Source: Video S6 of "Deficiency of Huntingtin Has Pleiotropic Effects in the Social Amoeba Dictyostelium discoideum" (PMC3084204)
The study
The authors disrupt hd, the Dictyostelium counterpart of the human Huntington's disease gene, in AX3 cells and compare the mutant with wild type in growth and development. When starved, wild-type Dictyostelium cells normally signal to one another with cAMP and gather by chemotaxis into multicellular aggregates.

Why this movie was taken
It belongs to a set testing how ions in the medium affect early development of hd-null cells. Here hd-null cells are starved with 1 mM CaCl2 and 1 mM EGTA, a calcium chelator, both present; the related experiments were done submerged in KK2, a low ionic strength phosphate buffer. Brightfield, single panel, no fluorescent marker, so grey levels reflect only how cells and the layer transmit light. Images were captured every 15 s over 8 h; the clip is described as representative of the time between 5 and 6 h. It has 178 frames, with no printed clock or scale bar.

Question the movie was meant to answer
With calcium and its chelator both present, what do starved hd-null cells do over time, in shape, movement and organisation across the field?

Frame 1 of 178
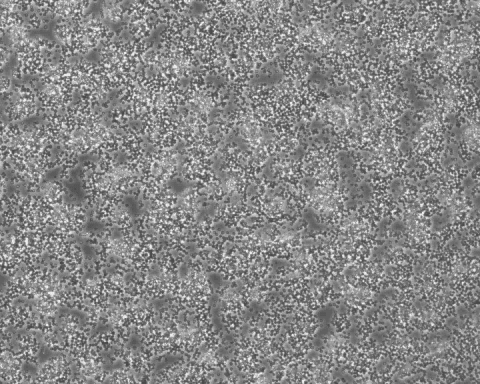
The system is a dense, starved population of hd-null Dictyostelium amoebae. In wild-type cells, starvation induces the cAMP signalling machinery: cells sense cAMP through surface receptors, secrete more of it, and relay waves through the population. They elongate, crawl up the gradient with actin-driven pseudopods, and join into streams. Cell contacts rely first on calcium-dependent adhesion such as DdCAD-1, later also on chelator-resistant csA.

The experiment asks whether losing huntingtin makes these steps dependent on ions in the medium. EGTA binds calcium roughly one to one, so equal amounts should leave far less than 1 mM free, though not zero. Low ionic strength buffer also loads the contractile vacuoles, which expel water.

At the start of this clip, said to represent 5 to 6 h of starvation, the cells form a crowded but uneven layer without streams, spirals or mounds. Most resolvable cells look compact and round rather than elongated and aligned. The smooth grey patches are probably substrate left bare between cells, since isolated ring-like cells stand out within them; hazier bright areas may be cells piled up. This patchiness could be early clustering or simply uneven settling. A still frame cannot show whether cells are moving or signalling.

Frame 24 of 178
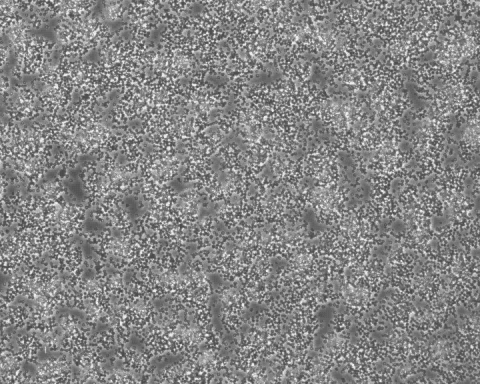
The hd-null cells are rearranging locally but not yet gathering. The speckle of cells differs from frame to frame, and a few small gaps near the left side have narrowed or been partly occupied. The larger gaps keep their positions and rough shapes, which supports reading them as bare substrate. About half of the cells can be followed for 3 minutes, and a typical one ends only about an eighth of a cell spacing from its start, against roughly two fifths in the study's wild-type movie. The mutants are therefore probably alive and extending protrusions but barely travelling, and some of the shimmer could be rounded cells jostling in place.

If each frame is one 15 s capture, this spans almost 6 minutes. In the wild-type movie, bands of altered cell shape sweep an equally crowded layer about every 3 minutes, so nearly two should have passed here. No travelling band, common alignment or shared inward movement appears. That suggests coordinated relay is weak or absent, although cAMP itself is not measured.

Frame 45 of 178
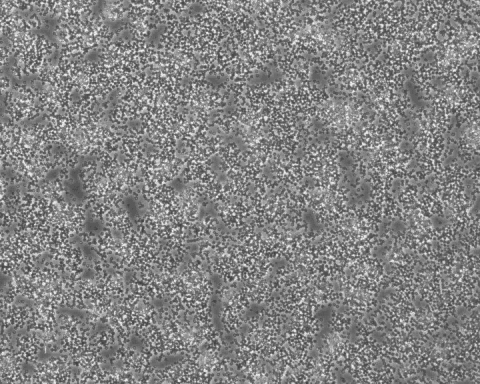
The hd-null layer is becoming more even, the opposite of what gathering would produce. Several of the hazy patches that I read as piled cells have faded, and the cells within them now stand out one by one, as if they have come down into a single layer. Smaller gaps fill in as well: over the first 11 minutes or so, at one capture per frame, about a fifth of the open area is lost. The larger gaps remain in place, with only small changes at their margins. Probably, loosely attached cells are slipping off one another and settling or spreading into nearby space by short, undirected movements. If so, adhesion is too weak to hold piles together, as might be expected with EGTA limiting calcium-dependent contacts, though adhesion is not measured here. Because the cells look sharper rather than softer, loss of focus is an unlikely cause.

The initial patchiness is therefore not the start of growing aggregates; it may have been uneven settling, or loose clumps made earlier and now coming apart. Resolvable cells remain compact, with no streams or travelling bands, so I still see no sign of coordinated chemotaxis.

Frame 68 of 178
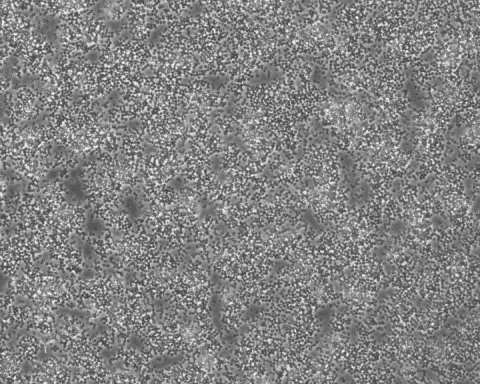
The hd-null cells keep shuffling locally without organising, and the layer goes on evening out. Several smaller gaps, including one right of centre, become slightly paler, and the arm at the upper end of the largest left-hand gap begins to fill, probably as neighbouring cells edge in; the body of that gap holds its outline. Coordinated chemotaxis would instead enlarge gaps as cells withdrew into streams.

Hazy patches at upper right and left are still distinct, and one near the upper left edge is clearer, but the total hazy area shrinks by about a sixth in this interval. Cells are therefore piling and unpiling locally while unpiling wins overall.

The cells are also becoming less mobile: over 3 minutes a typical cell now shifts about a tenth of its spacing to the next, a little less than at the start. I find no rhythm or front in the layer, where wild-type cells show one about every 3 minutes. With resolvable cells still compact, the mutants look unpolarised, consistent with absent or weak relay. In the study's movie of hd-null cells with calcium alone, waves and streams do form, so scarce free calcium is a likely cause here.

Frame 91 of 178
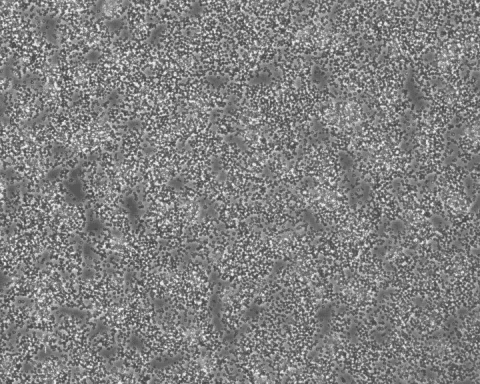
The hd-null cells keep exchanging places locally, and their loose clusters fluctuate without growing into aggregates. Hazy patches right of centre and near the top, which had dimmed, brighten again in the places they held at the start and persist through the second half of the interval, while the one at upper right becomes more diffuse and one on the left shrinks. Cells probably pile up and slip apart at the same few crowded spots, as if contacts form but do not hold. Rounding or lifting off the substrate could produce the same haze. The total hazy area hardly changes this time.

At the margins, one larger left-hand gap narrows and lengthens, and cells fill much of the arm at the upper end of the largest gap, whose body barely changes. This is slow movement with no shared direction, and the cells continue to slow down.

After almost 6 more minutes, at one capture per frame, the patches neither draw in surrounding cells nor spread as a band. Resolvable cells stay compact, so coordinated relay still looks absent or too weak to organise them, though signalling and adhesion are not measured.

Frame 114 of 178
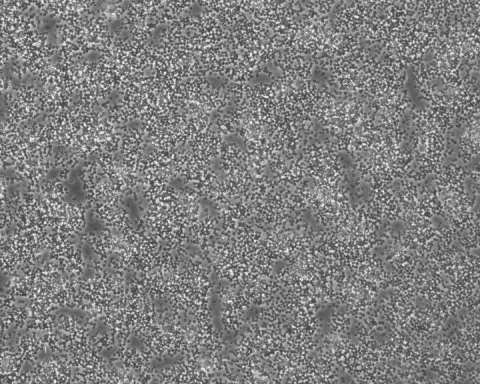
The hd-null clusters are again failing to mature, and the layer continues to even out. The broad hazy patch in the upper right half, conspicuous at the start of this interval, gradually loses contrast and largely merges into the surrounding speckle, and the one near the right edge also weakens, while the patch right of centre persists. A stable aggregate would have tightened and recruited neighbours, so these cells have probably slipped apart or flattened.

The open gaps are now nearly static. The body of the largest left-hand gap keeps the few round cells it already held, the elongated upper-right gap is unchanged, and the only clear movement is a little further filling of the largest gap's arm. Cells are moving less throughout the layer, in even regions as well as hazy ones: a typical cell shifts under a tenth of its spacing in 3 minutes. They are probably losing protrusive activity, although closer packing could also hold them in place.

About 28 minutes into the clip, at one capture per frame, there is still no stream or travelling band. At the pace of the wild-type movie, about nine waves would have passed, which strengthens the case for absent or very weak coordination, without showing whether signalling, response or adhesion is limiting.

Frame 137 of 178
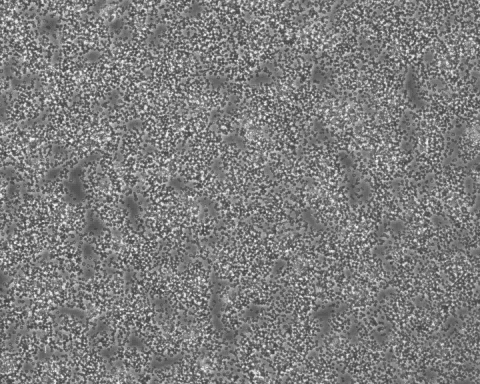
The hd-null cells still rearrange over short distances, and one margin now moves the other way. Cells vacate the upper end of the largest left-hand gap, so the arm that had been filling opens again, while a small, smooth, rounded patch just beside it becomes clearer. Neighbours may be pulling together briefly and exposing substrate, which would mean cell contacts are weakened rather than abolished. Csa-type adhesion or residual free calcium could allow this, but neither is measured, and rounding cells would look similar.

The haze at upper right, which had faded, returns midway through the interval, while the patch right of centre disperses. Across the whole field the losses outweigh the gains: total hazy area falls by about a fifth, one of the larger drops so far. Loosening therefore outpaces re-forming, even though crowded spots can recover.

After about 34 minutes at one capture per frame, most gaps are unchanged, no patch recruits from a distance, and resolvable cells remain compact. The layer is also quieter than before, with each cell keeping its neighbours longer. Short-range rearrangement continues, at a falling pace, without visible long-range guidance.

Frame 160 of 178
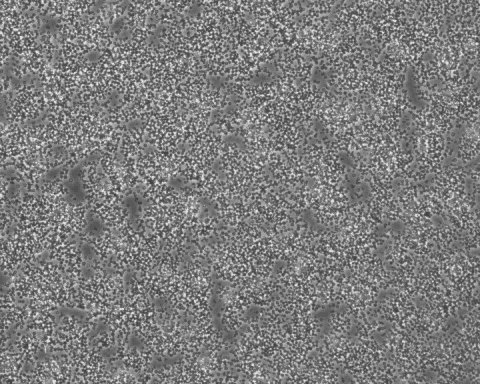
The hd-null cells have little left to show but slow, local adjustment. The arm of the largest left-hand gap stays open, slightly paler but no less clear of cells, and the rounded patch beside it grows no further. Had those cells been contracting into a lasting clump, the patch should have tightened and drawn in others; instead the margin has simply settled in a new position. In the neighbouring gap, cells move aside at the upper end and the open area there broadens a little.

The hazy patches barely change: the pattern at the end of the interval closely resembles that at the start, and total hazy area falls only slightly. Cells that remain piled or rounded therefore neither gather more neighbours nor disperse quickly.

At about 40 minutes, assuming one capture per frame, resolvable cells are still unpolarised and most gaps unmoved. A typical cell now shifts only about one thirteenth of its spacing in 3 minutes, a little over half the distance at the start. The block therefore looks sustained and accompanied by declining motility, but whether it lies in cAMP relay, the response to it, the cytoskeleton or adhesion stays open.

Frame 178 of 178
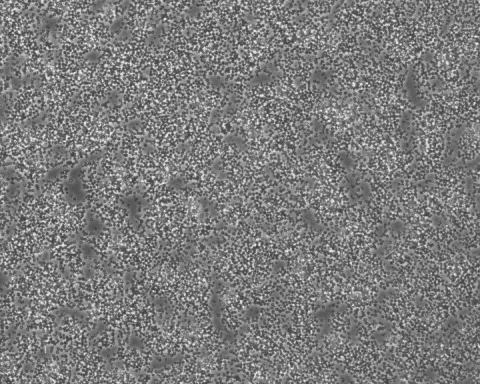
The hd-null cells end the clip without aggregating and distinctly less active than they began. The arm of the largest left-hand gap and the neighbouring gap hold their shape through this interval, as do most others. The one clear change is a hazy cluster right of centre, in the upper half, which brightens midway and persists. Cells probably pile up or round up there, but it draws in no surrounding cells.

Over about 44 minutes at one capture per frame, hazy area has shrunk to roughly a third of its starting value, and the distance a typical cell moves in 3 minutes has fallen by about two fifths. Resolvable cells stay compact, and I see no streams, bands or mounds. With calcium and EGTA together, the mutants therefore show no visible aggregation in this window. In the study's movie of hd-null cells with 1 mM calcium alone, waves pass about every 3 minutes and short streams form, so removing free calcium is the likely reason for the difference; EGTA could also act by acidifying the medium or binding other cations. Wild-type cells in the same mixture are needed to show that the effect depends on huntingtin loss, and later recovery remains possible.

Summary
Starved wild-type Dictyostelium cells relay cAMP, polarise, crawl up its gradient and adhere into streams and mounds. Here, hd-null cells with calcium and EGTA together took none of these visible steps; their layer evened out and quietened. The clip represents 5 to 6 h of starvation; one capture per 15 s gives about 44 minutes, so exact times are uncertain.

By about 11 minutes (frame 45), cells had filled roughly a fifth of the open area, mostly small gaps; after that the open area hardly changed. Hazy patches, probably piled or rounded cells, faded throughout, from about 10% to under 4% of the field, although single patches dimmed and recovered at the same spots. Cells filled an arm of the largest gap by about 28 minutes (frame 114), vacated it again by 34 minutes (frame 137), and left it open. Movement declined steadily: the distance a typical cell shifted in 3 minutes fell from about an eighth to about one fourteenth of a cell spacing. Cell outlines stayed sharp, so defocus does not explain this. The limiting step, whether cAMP relay, response, cytoskeleton or adhesion, is not measured.

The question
In this window, the hd-null cells stay compact, shift over short and shrinking distances, and remain a dispersed, increasingly even layer. I see no elongation, common alignment, streams, travelling bands or mounds. Frames 1, 45, 91, 137 and 178 show this: the large gaps persist, and hazy patches fade without recruiting neighbours.

The comparison movies make the absence meaningful. Wild-type cells show waves about every 3 minutes and stream within the same span, and hd-null cells with calcium alone show similar waves and shorter, broken streams. Neither appears here, which supports free calcium as what the mutants need. Other work proposes that without added calcium or magnesium these mutants cannot start the cAMP-induced calcium transients that may reinforce relay (PMC3352040). The movie does not show the remaining hours, very weak waves could be missed, and wild-type cells in the same calcium and EGTA mixture are needed to tie the effect to huntingtin loss.

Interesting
1. The cells slow down steadily (frame 1 to 178), in even regions as well as in hazy ones. In the study's movie of hd-null cells in their usual buffer, movement stays nearly constant. Chelation may drain internal calcium stores and weaken protrusion: preincubation with 10 mM EGTA slows wild-type chemotaxis, whereas 5 mM for up to an hour does not (PMC555953), so the mutants would have to be unusually sensitive. Closer packing is an alternative. Slowing: fairly sure; cause: a guess. Test with sparse labelled cells, an F-actin reporter and calcium add-back.

2. The layer evens out here, with about a third less coarse patchiness by the end, whereas in their usual buffer hd-null cells collide into loose clumps and patchiness rises slightly. Calcium-dependent contacts may be too weak to keep clumps together, or piled cells may simply settle. Evening: fairly sure; cause: unsure. Test with confocal z-stacks and a cell-dissociation assay, with DdCAD-1 and csA levels.

3. Cells leave the largest gaps open while small ones fill early (frame 1 against 45 and 178). Motility may be too short-ranged to cross open substrate, or attachment may be poor there. Persistence: fairly sure; cause: a guess. Test by measuring detachment under shaking, and by applying cAMP pulses to see whether polarity and streaming recover.

